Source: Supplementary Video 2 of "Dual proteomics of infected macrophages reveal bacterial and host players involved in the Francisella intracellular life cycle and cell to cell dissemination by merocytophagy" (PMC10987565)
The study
The authors combine proteomics of Francisella novicida-infected mouse macrophages with live imaging to study the bacterium's life inside host cells and how it comes to be in new cells.

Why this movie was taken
It is one of three time-lapse examples of infected cultures. J774A.1 mouse macrophage-like cells carry a nuclear red fluorescent protein (mKate2; red/orange nuclei). They were infected at 100 bacteria per cell with wild-type F. novicida constitutively expressing GFP (green = bacteria) for 1 h, washed, then kept in medium with gentamicin, which kills bacteria outside cells. Single panel: grey transmitted-light image with green and red overlaid, Incucyte S3, 20x objective. Images were taken every 2 min; the file seems to repeat frames. Printed clock, apparently h:min:s, runs from 00:28:00 to 18:56:00; its zero point is not stated. The scale bar reads "100 unit" (probably µm, not confirmed).

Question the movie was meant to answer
How do the green signal and the macrophages behave over time, where does green appear, and what are the cells around it doing?

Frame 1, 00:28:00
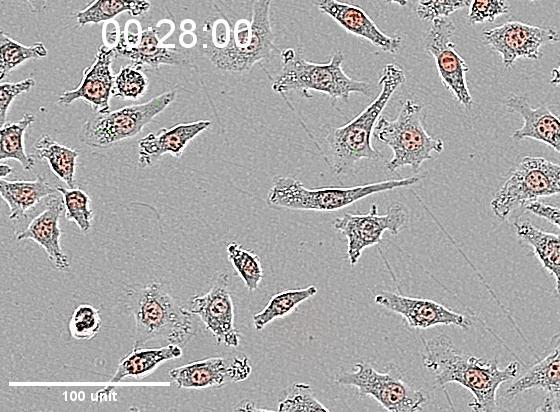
These J774A.1 macrophages crawl over the dish, sample their neighbours and engulf particles; here the particles included GFP-expressing *Francisella novicida*. In other work, this bacterium resists killing in the phagosome, uses its type VI secretion system to break into the cytosol within hours, and multiplies there. Macrophages can answer by sensing bacterial DNA through AIM2 and dying by pyroptosis. Gentamicin in the medium kills bacteria outside cells, so GFP that brightens within a cell should mainly report intracellular growth. GFP in a previously dark cell could mean transfer by contact, uptake of an infected cell's remains, or late growth of a few bacteria taken up at the start, too dim to see until then.

At this point infection is established in few cells, or is still mostly below detection. Only faint GFP specks are visible, clearest in an elongated macrophage in the upper left and beside the nucleus of one near the centre, so most cells cannot yet be called infected or uninfected. The population looks healthy: cells are spread or polarised, with ruffled margins, vesicle-filled cytoplasm and intact mKate2-positive nuclei. One rounded, refractile cell at lower left may be dividing or dying. Wide gaps separate many cells, so any contact-dependent spread would rely on migration.

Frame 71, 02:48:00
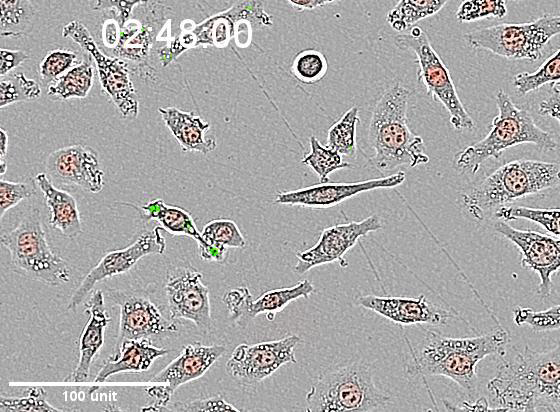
Intracellular *Francisella* is multiplying in a few macrophages while most of the culture stays GFP-negative and keeps crawling and dividing. The speckled macrophage from the upper left migrated toward the centre-left; its scattered GFP specks brightened by about 01:14, then became dense clusters at opposite ends of the cell by 01:54–02:02. Its GFP area roughly tripled between about 00:50 and 02:40, so growth within the protected host explains this better than regrouping alone. It pressed against neighbours at 01:48–01:56 and again at about 02:20–02:34, leaving them dark. By 02:48 it has narrowed and touches another dark neighbour, with a GFP cluster right at the contact. Whether bacteria have crossed is unresolved; the host's nucleus is still visible, so there is no clear lysis.

Light infection does not block mitosis: near the centre, a macrophage carrying a GFP speck rounded by 01:48, cleaved from 02:12 and its daughters re-spread, with GFP visible in one. Division can thus pass bacteria on without cell-to-cell transfer. The earlier rounded cell at lower left appears to have re-spread, arguing against death.

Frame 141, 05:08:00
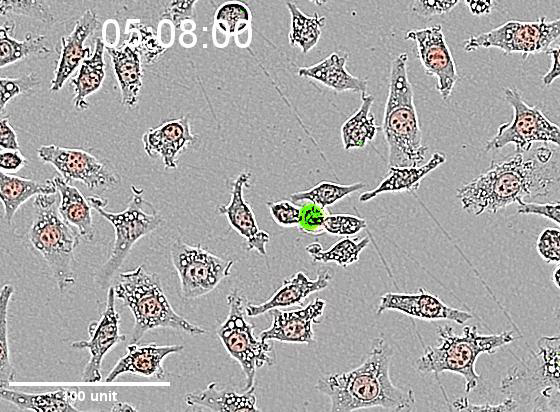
The bacteria in the main host have multiplied to fill much of the cell, and the macrophage is now losing its normal form. It separated from its 02:48 neighbour by 03:02, but that cell reached it again and held on from about 03:12 to 03:32, with GFP clusters at the interface; it stayed dark, so twenty minutes of contact produced no detectable transfer. The host re-spread by 03:34 with GFP scattered around its nucleus, rounded briefly near 04:00, stretched again, then settled as a GFP-filled ball by about 04:20. Its GFP area grew about threefold, to some 240 µm² by 04:30. Continued intracellular replication best explains the gain, although rounding also concentrates signal. Rounding this long without dividing suggests a failing cell, perhaps dying, but the GFP remains compact and no burst is visible.

Dark macrophages now press against it on several sides. The first, attached from about 03:36, is the GFP-free daughter of the speckled macrophage near the centre; another is probably a daughter of two nearby cells that divided between 03:12 and 03:58. They may be sensing a dying cell and preparing to engulf it, or simply meeting it by chance; none shows GFP. The other speckled host near the centre has barely brightened, so bacterial growth differs widely between hosts.

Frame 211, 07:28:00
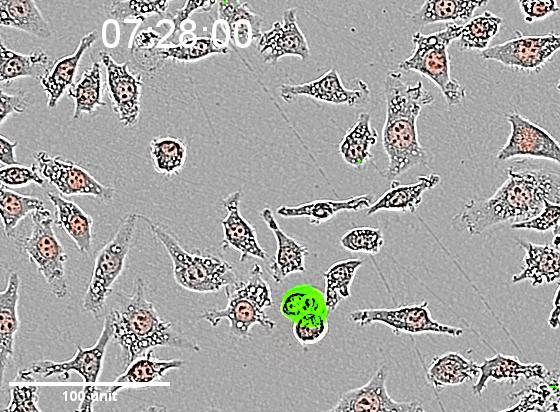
The heavily infected macrophage is filling further with bacteria while neighbours press against it in turn, and two of them now stay attached. Its GFP disc widens from about 14 to 21 µm by 06:50, fitting continued bacterial growth, though glare enlarges the edge. Meanwhile it shifted about 50 µm toward the lower cells, probably loosened from the dish and towed by attached macrophages. One of those lower cells came up and joined it at 06:00–06:04, and a second by about 06:22.

Contact alone did not suffice: several neighbours pressed against it and left without detectable GFP, including one that rounded, then re-spread. From 06:24 the GFP lost its round outline and overlay the two attached cells, drew back by 06:42, then spread over them again from 06:54; by 07:28 it covers much of one and the upper part of the other. Signal that comes and goes within minutes fits the rounded host lying over its neighbours, or glare, better than bacteria inside them, though the start of engulfment cannot be excluded. Lysis is not seen.

The central speckled host remains dim, while a dark macrophage at lower right rounded and divided between 06:18 and 06:42.

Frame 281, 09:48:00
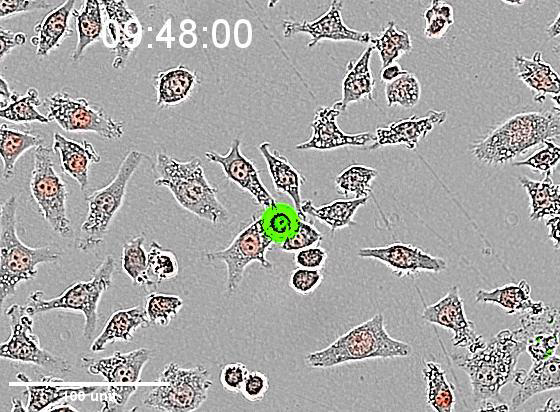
The dying host still holds its bacteria together while neighbours gather around it, and no transfer can be confirmed yet. GFP over the two attached cells receded by 07:34, covered both again at 08:28–09:04, then withdrew once more; uptake should leave lasting signal, so shifting overlap or glare is likelier. Between about 09:06 and 09:20 the host lay right across the first of these cells, whose rim showed through the GFP. That macrophage, in contact since about 06:00, is the spread cell now beside the host, still dark. The second attached cell divided by about 09:24, and both daughters are dark.

By 09:48 the host is a compact, GFP-filled ball with a dark, ringed core, probably condensed cell contents. No burst is visible; its bacteria may still be sheltered from gentamicin. Several macrophages now touch it with extended processes, perhaps drawn by dying-cell signals and preparing to engulf it.

Elsewhere, dark macrophages keep rounding and dividing, though one large-nucleated cell beside the central host split unequally at 09:18–09:28 into two cells and a small compact body, a probable faulty mitosis. The central host's speck is no longer detectable after about 08:28, through clearance, dilution or defocus, while speckled GFP persists in a vacuolated cell at lower right.

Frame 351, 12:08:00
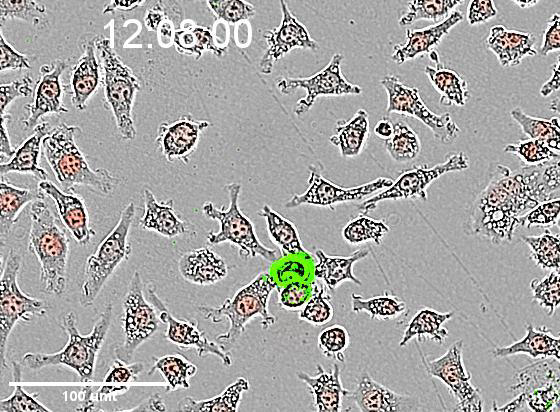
The macrophage pressed against the dying host now probably carries some of its bacteria, the best candidate for transfer so far. This neighbour has held the host since about 06:00, and was still dark when last seen clear of it, near 11:14. GFP then reached over it on and off, and from about 11:34 to 12:02 the host lay largely on top of it, the cell's rim showing through. As it re-emerges at 12:04–12:08, granular GFP lies within or against its outline around a visible nucleus, and specks mark the edge of the spread macrophage on the other side. The host's dark core has become crescent-shaped, consistent with distortion as neighbours pull at it.

Piecemeal engulfment of the host with its bacteria fits this; in other work, macrophages also acquire *Francisella* by trogocytosis, taking bites from living cells [PMC4786427]. Earlier overlap receded, so adhering fragments or glare remain possible until the GFP persists after separation. No abrupt burst is visible.

Contact clearly precedes any transfer by more than five hours, and other touching macrophages stay dark. Away from the cluster, dark cells still complete divisions.

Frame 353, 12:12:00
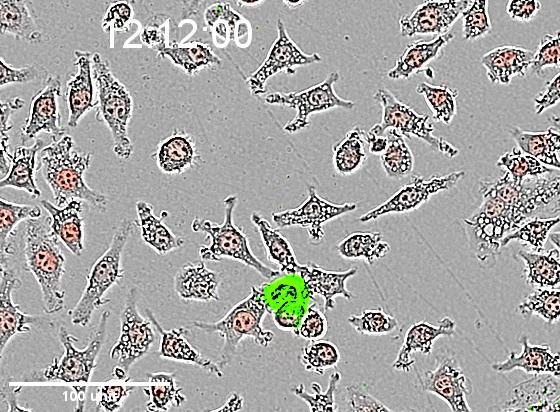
The dying host is being pressed out of shape by the macrophages around it, and some of its bacteria-laden material lies against its neighbours. Over four minutes the lobed GFP mass becomes more angular, while its crescent-shaped dark core persists and the GFP stays together, so this is deformation rather than collapse or an open burst. A softened host cortex, pulled by the macrophages gripping it, would explain this.

The rounded macrophage beneath has near-continuous GFP over its upper part and one flank, while its far side stays clear. Host material draped over it, or a phagocytic cup partway closed, fits as well as bacteria inside.

A tongue of GFP reaches the next rounded cell, which is still dark inside. Another neighbour has pressed closer along the host's side without visibly acquiring GFP.

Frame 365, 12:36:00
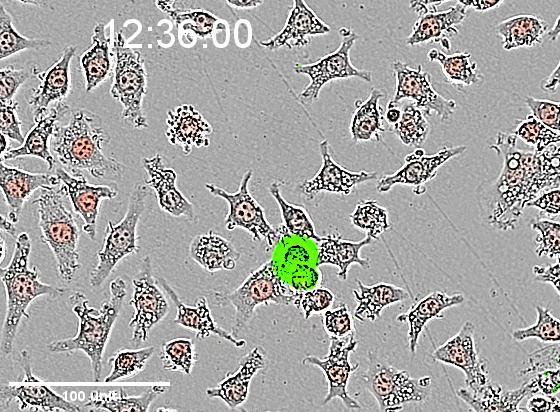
The dying host still holds most of its bacteria together, while the rounded macrophage pressed beneath it looks increasingly like a real recipient. The host's outline eased back toward round by 12:16 and its dark core persisted, so its contents are still confined.

In the rounded neighbour, GFP lay along one flank, then ringed its still-visible nucleus by 12:20–12:24. It shrank back to one side at 12:32 and covers nearly the whole cell at 12:36. Recurring signal that follows this cell's outline favours bacteria or host fragments on or in it, perhaps in a closing phagocytic cup. The swings are too fast for bacterial growth and fit shifting overlap or glare from the saturated host, so internalization remains unproven. GFP specks also recur at the edge of the spread macrophage alongside, fitting small bites or adhering debris.

The next rounded cell, which the GFP tongue had reached, is re-spreading without detectable GFP: touching the host's material left no visible infection there. Away from the cluster, a dark rounded macrophage abruptly blebs at 12:36, through either division or death.

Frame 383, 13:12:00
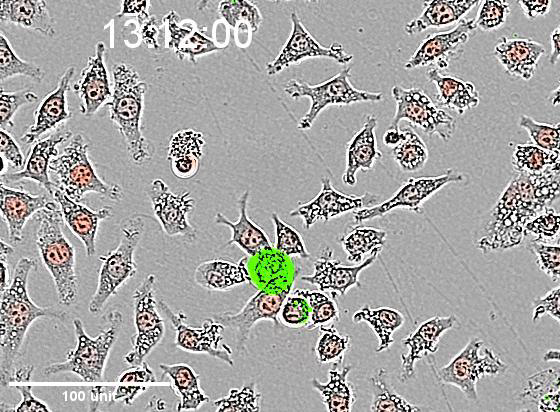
The rounded macrophage beneath the host now looks like a genuine recipient of bacteria. From about 12:40 onward a granular GFP patch stays on its flank, on the side away from the host, and by 12:48 a gap separates the two main bodies. Glare from the host would not favour the far side, so bacteria or host fragments in or firmly attached to this cell fit best. The near-complete coverage at 12:36 was thus mostly overlap. Uptake of a piece, by trogocytosis or engulfment, is likely; the patch holds near 60 µm², so replication there is unproven.

The host itself changes at 12:38–12:46: its dark core disperses into scattered granules, and its GFP disc, standing apart again, measures about 25 µm against 21 µm at 10:00–11:00. Swelling with internal breakdown fits, as would flattening, and glare may add to it. It was not swallowed whole and did not visibly burst. Other macrophages keep hold of it, and the one to the left now reaches it, all without clear GFP.

The blebbing dark macrophage has extruded a smooth, refractile body by 13:06, favouring death over division, with no detectable infection.

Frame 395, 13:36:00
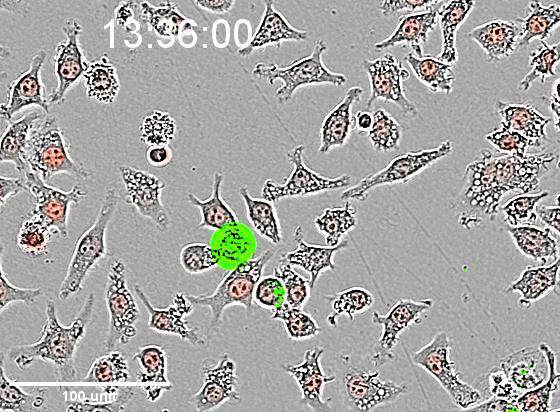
The recipient macrophage is keeping its bacterial cargo, which strengthens the case for transfer. Its granular GFP patch persists throughout, shifting over the rounded cell while its nucleus stays visible, and the spread macrophage now lies between it and the host, making glare an unlikely source. The patch does not clearly grow, as expected over 24 minutes whether the bacteria are replicating slowly or merely held. By 13:36 its GFP extends into the junction with the adjoining macrophages; passage to them is unproven.

The host remains a compact, GFP-filled ball without visible rupture. One gripping macrophage largely pulls away by 13:36 with no detectable GFP, so contact again did not guarantee acquisition.

Two dark macrophages at left rapidly contract, round and bleb, one with concentrated mKate2; mitosis or death remains possible, without detectable bacteria. At lower right, a pale, ballooned, vacuolated cell contains sparse GFP specks, suggesting loss of membrane integrity, possibly lytic death at low bacterial load.

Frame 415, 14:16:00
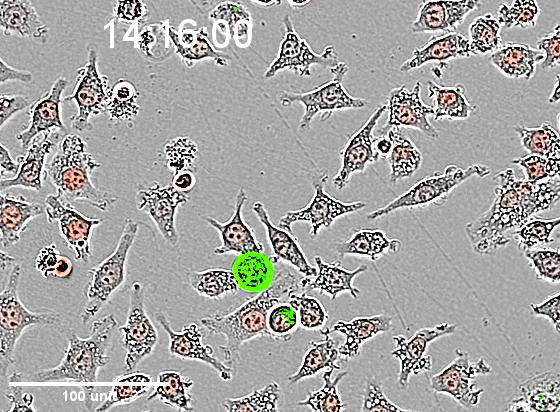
The recipient macrophage is retaining its bacterial cargo while staying rounded, so stable acquisition now looks more secure than further spread. Its granular GFP patch moves around the nucleus but stays within the cell outline through 14:16, even as the lower neighbour moves away without detectable GFP and the adjoining one stays dark. The signal reaching their junction at 13:36 therefore probably belonged to the recipient. The patch shows no clear gain, so replication in this cell remains unproven.

The original host remains an intact, GFP-filled ball, perhaps slightly smaller, suggesting that bacterial expansion has stalled. The macrophage on its left re-spreads, and the one that had pulled away reaches back by 14:10; neither gains detectable GFP.

The two blebbing dark macrophages at left now look like deaths rather than mitoses: each has left a compact, refractile body beside clustered blebs, one with concentrated mKate2, and no daughters re-spread. This fits apoptosis-like death; bacteria below detection cannot be excluded as a cause.

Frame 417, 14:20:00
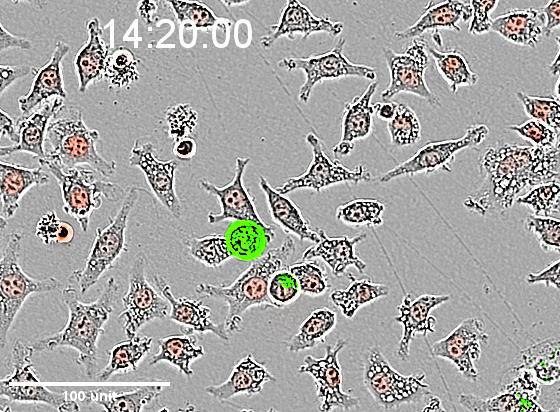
Neither the infection nor the culture changes state in these four minutes. The original host remains a sealed ball packed with bacteria, and the rounded recipient keeps its granular GFP patch. That patch swings from one flank toward the top of the cell without growing, beside a still-visible nucleus. Such quick repositioning fits cargo moving within a rounded cell, or the cell itself turning, rather than replication. The macrophage above the host now runs a thin process down the host's side, tightening its grip. It stays dark, as do the other neighbours.

At lower right, a macrophage with denser GFP clusters lies against the pale, ballooned cell. It came into view because the imaged field shifted, so its infection is not a new event. It could have taken up bacteria from its dying neighbour or been infected independently; its history was not recorded. It does show that the central cluster is not the only group of adjoining infected cells.

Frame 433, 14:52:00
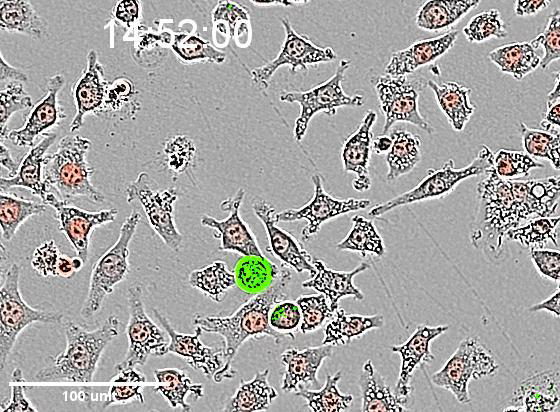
The recipient macrophage is holding its bacterial cargo without visibly amplifying it. Its GFP patch moves from the top of the rounded cell to one flank, then breaks into scattered granules by 14:52 beside a still-visible nucleus. Cargo splitting up or the cell turning fits better than growth; partial killing is possible. The adjoining macrophage rounds beside it and partly re-spreads, still dark, so this contact gave no detectable transfer.

The original host stays sealed and packed with GFP, slightly smaller at the end. The macrophage on its left lets go around 14:46 and remains dark, while the one above keeps its hold.

Macrophages are probably clearing dead neighbours too. At left, an elongated dark cell touches a compact refractile body at 14:26; by 14:30 the body has vanished and the cell has shortened, before re-extending. Efferocytosis fits, though the body may have floated away. The mKate2-rich body below loses its bright rim and shrinks into smaller pieces, supporting apoptosis-like breakdown, as a neighbour's process reaches it.

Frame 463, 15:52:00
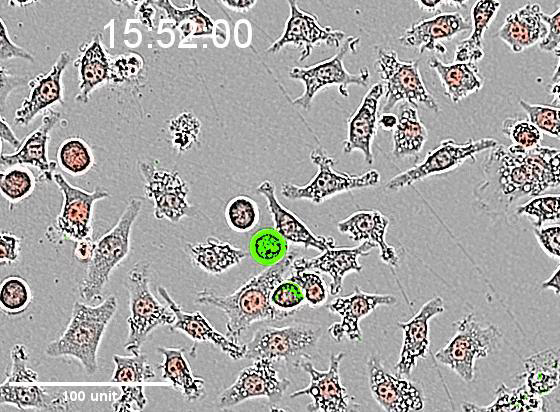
The dying host still keeps its bacteria packed inside, while the neighbour that gripped it longest lets go, apparently to divide. That macrophage holds on through 15:32, rounds by 15:42 and stands apart as a smooth, dark sphere at 15:52. Mitotic rounding fits best, though no daughters have formed. Hours of contact therefore gave it no detectable bacteria. The macrophage on the host's left repeatedly touches and releases it, also staying dark. The host's GFP disc shrinks from about 23 to 21 µm, with no sign of bursting or renewed bacterial growth.

The recipient remains rounded, with its granular GFP cargo shifting between flanks. Its GFP area, steady at 60–65 µm² for nearly three hours, edges up to about 77 µm² after 15:36. Replication may be starting, though regrouping could still explain a rise this small. Specks reach the adjoining macrophage around 15:32–15:42 and are gone by 15:52, so they do not establish onward transfer.

Several dark macrophages at left have also rounded smoothly without blebbing, probably entering mitosis; one near the top completed division by about 15:42. Beside them, a macrophage contacts the shrinking mKate2-rich corpse, while the neighbouring blebs are largely gone, consistent with clearance.

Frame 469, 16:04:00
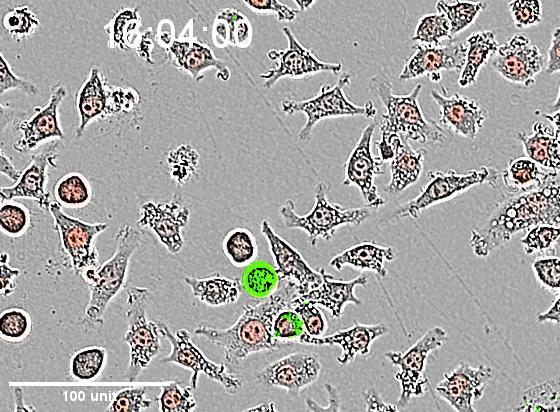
The macrophage that gripped the dying host longest is now in mitosis, still without detectable bacteria. A dark bar crosses the rounded cell from about 15:56 to 16:02, consistent with chromosomes aligned at a metaphase plate, and by 16:04 the cell lengthens and dents slightly, perhaps entering anaphase. This supports the mitotic reading at 15:52: hours against a heavily infected host have not stopped its cell cycle. At lower left, another dark macrophage retracts within about four minutes and rounds smoothly without blebbing, probably also for mitosis.

The host stays sealed and packed with GFP while the elongated macrophage beside it remains dark. The recipient keeps its granular cargo, mainly on the flank facing the adjoining macrophage, and its GFP area keeps rising, to nearly 90 µm². Since the host's disc is not widening, bacterial replication is becoming the better explanation. GFP specks reappear over that neighbour's upper edge from about 15:56. Their recurrence makes passage of small fragments worth considering, but without a lasting patch inside the cell, adhering debris or overlap is equally plausible.

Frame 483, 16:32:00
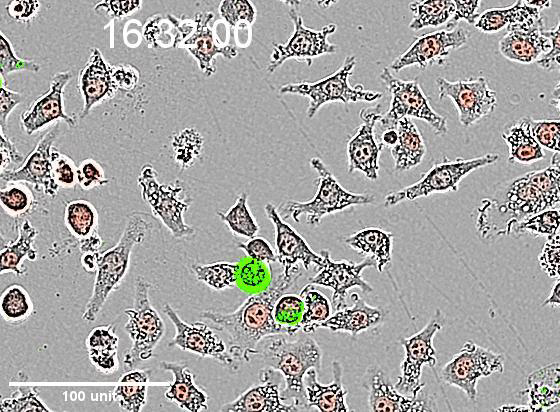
The macrophage that had gripped the dying host completes mitosis, and neither daughter inherits detectable bacteria. It elongates at 16:08, is pinched into two by 16:14, and the daughters re-spread by 16:28–16:32. One already presses against the host again, perhaps drawn back by dying-cell signals or simply spreading into it. At left, an mKate2-positive rounded cell also divides by 16:28, and the lower-left rounded cell becomes two-lobed, probably in cytokinesis; both stay dark. The mKate2-positive macrophage that was touching the corpse has rounded, likely for its own division.

The host remains sealed. The recipient's GFP gathers into a denser patch along its lower flank by 16:28 and its area reaches about 125 µm², nearly double the level held before 15:36. Replication in the new cell now fits best, because regrouping alone should not enlarge the patch; a cluster turning flat to view could add to it. Specks over the adjoining macrophage still come and go.

A second GFP-packed, rounded host comes into view at the left edge because the field shifted, and a spread macrophage beside it carries a GFP speck. This repeats the central pairing of a failing host with a lightly GFP-positive neighbour, but how that neighbour acquired its signal was not recorded.

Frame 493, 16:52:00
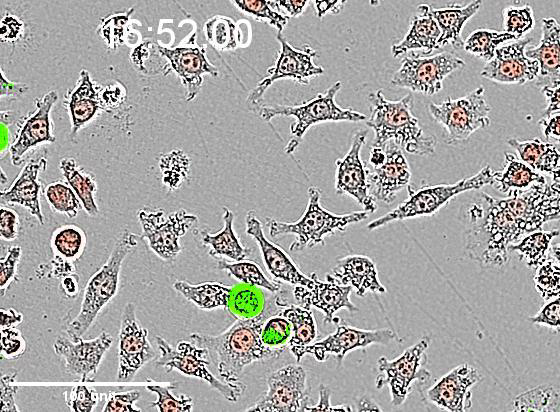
The recipient macrophage now holds its bacteria in one dense mass, about twice the GFP area it carried an hour earlier, which supports replication in the new host. The GFP has become nearly solid across the lower half of the rounded cell by 16:36 and stays there through 16:52, without the earlier swings between flanks; the nucleus remains visible beside it. Its area holds near 125 µm² over this interval, so growth has slowed or the cell has little room left.

GFP specks recur in and along the adjoining macrophage, notably at its upper edge from 16:38 to 16:48, but have largely faded by 16:52. Small fragments may be passing over, but no lasting patch has formed.

The original host stays sealed. The daughter pressed against it spreads into an elongated cell along its upper side, still dark, like the macrophage on its left.

At left, the mKate2-positive daughters elongate and re-spread, and a rounded dark cell at lower left divides between about 16:42 and 16:52. The cell beside the corpse is still rounded, so its suspected mitosis is unconfirmed.

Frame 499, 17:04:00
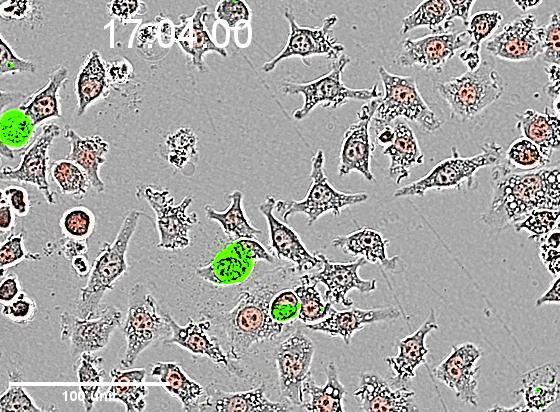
The dying host's containment appears to be failing, about twelve and a half hours after it settled as a ball. Its GFP is still compact at 16:56, swells by 16:58, bulges toward the daughter macrophage above it at 17:00, and by 17:04 is an irregular mass spread over parts of both attached cells. From about 17:00, fine GFP specks also scatter on the dish beside it, which earlier changes of shape did not show. Membrane rupture releasing bacteria or bacteria-laden fragments fits best, possibly with neighbours pulling on the host. In the study's own pyroptosis example, a similar ball throws out a cloud wider than itself between two consecutive frames; nothing of that size happens here. Most of the load stays together, so this is leakage rather than complete dispersal, and bacteria set free should now meet gentamicin.

The left macrophage shortens and draws in against the host as GFP covers much of its body. It may be engulfing the host, but GFP lying over both neighbours does not yet prove uptake.

The recipient keeps its dense mass beside a visible nucleus, without clear further gain. Specks persist over the adjoining macrophage, still without a lasting patch.

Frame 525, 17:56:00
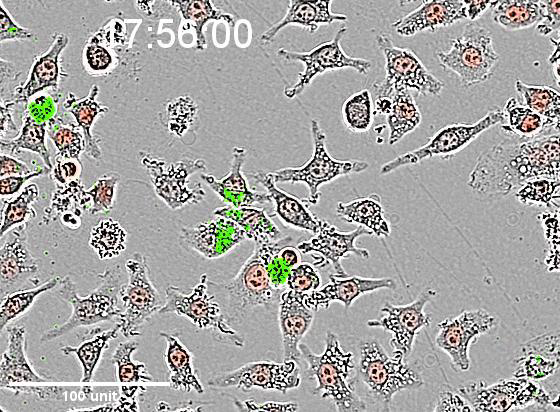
The first host's bacteria have been shared out among three macrophages: the one on its left and both daughters of the cell that had gripped it for hours. Its collapsing mass becomes lobed by 17:14–17:22 and separates by 17:38 into intracellular-looking GFP patches in the upper daughter, the lower daughter beside it and the left macrophage, which takes the largest share. All three stay spread, and no separate host remains. This is the strongest evidence yet for uptake of a failing host by attached neighbours. The load was divided up, so growth is not needed to explain it, and all three patches are already smaller by 17:56.

The second host, at left, leaks more abruptly: still a full ball at 17:42, it breaks into scattered GFP specks over its neighbours by 17:46–17:48 and is about half its size by 17:56. Membrane rupture fits best, though whether those neighbours take up the specks is unclear.

The earlier recipient fails at 17:38–17:50, about five and a half hours after it first showed GFP. Its smooth rim is lost, its mKate2-bearing nucleus shrinks into a small refractile body with a dark core, and the GFP mass is left beside it without a visible nucleus. Death with nuclear condensation fits better than a lopsided division.

Beside the corpse, the mKate2-positive cell divides and one daughter re-spreads, while an elongated dark macrophage suddenly rounds and blebs, probably dying.

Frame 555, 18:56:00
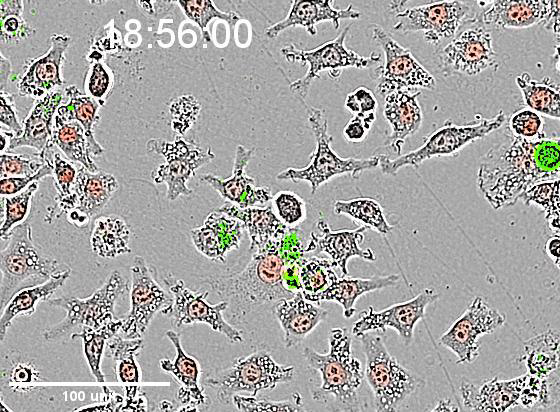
The dead recipient's bacteria are now spreading onto its neighbours, as those of its own host did. Its GFP mass spreads around the refractile body by 18:06, and granules surround the nucleus of the previously dark adjoining macrophage by 18:24 and are still there at 18:56, as the main load splits into two clumps beside a large, flat macrophage. A second round of uptake from a dying cell fits best, though adhering debris is possible and the flat macrophage may be taking a share. The refractile body never re-spreads, favouring condensed remains over a daughter cell.

The first host's three recipients stay spread but show no bacterial growth. Between 17:56 and 18:56 their GFP area falls by half in the left macrophage and by about four-fifths in the upper one, and almost vanishes from the cell between them. The nearby load from the dead recipient does not fade, so bleaching or defocus is unlikely; killing, perhaps of bacteria already exposed to gentamicin, or onward loss could explain it.

The second host's cluster breaks up by 18:26, leaving GFP patches over neighbouring macrophages, suggesting another shared load. A further GFP-packed host enters at the right edge from about 18:34 and moves onto a spread macrophage, without visible transfer. An elongated dark macrophage that had long touched the first host, yet took no GFP, rounds smoothly by 18:26, probably for mitosis.

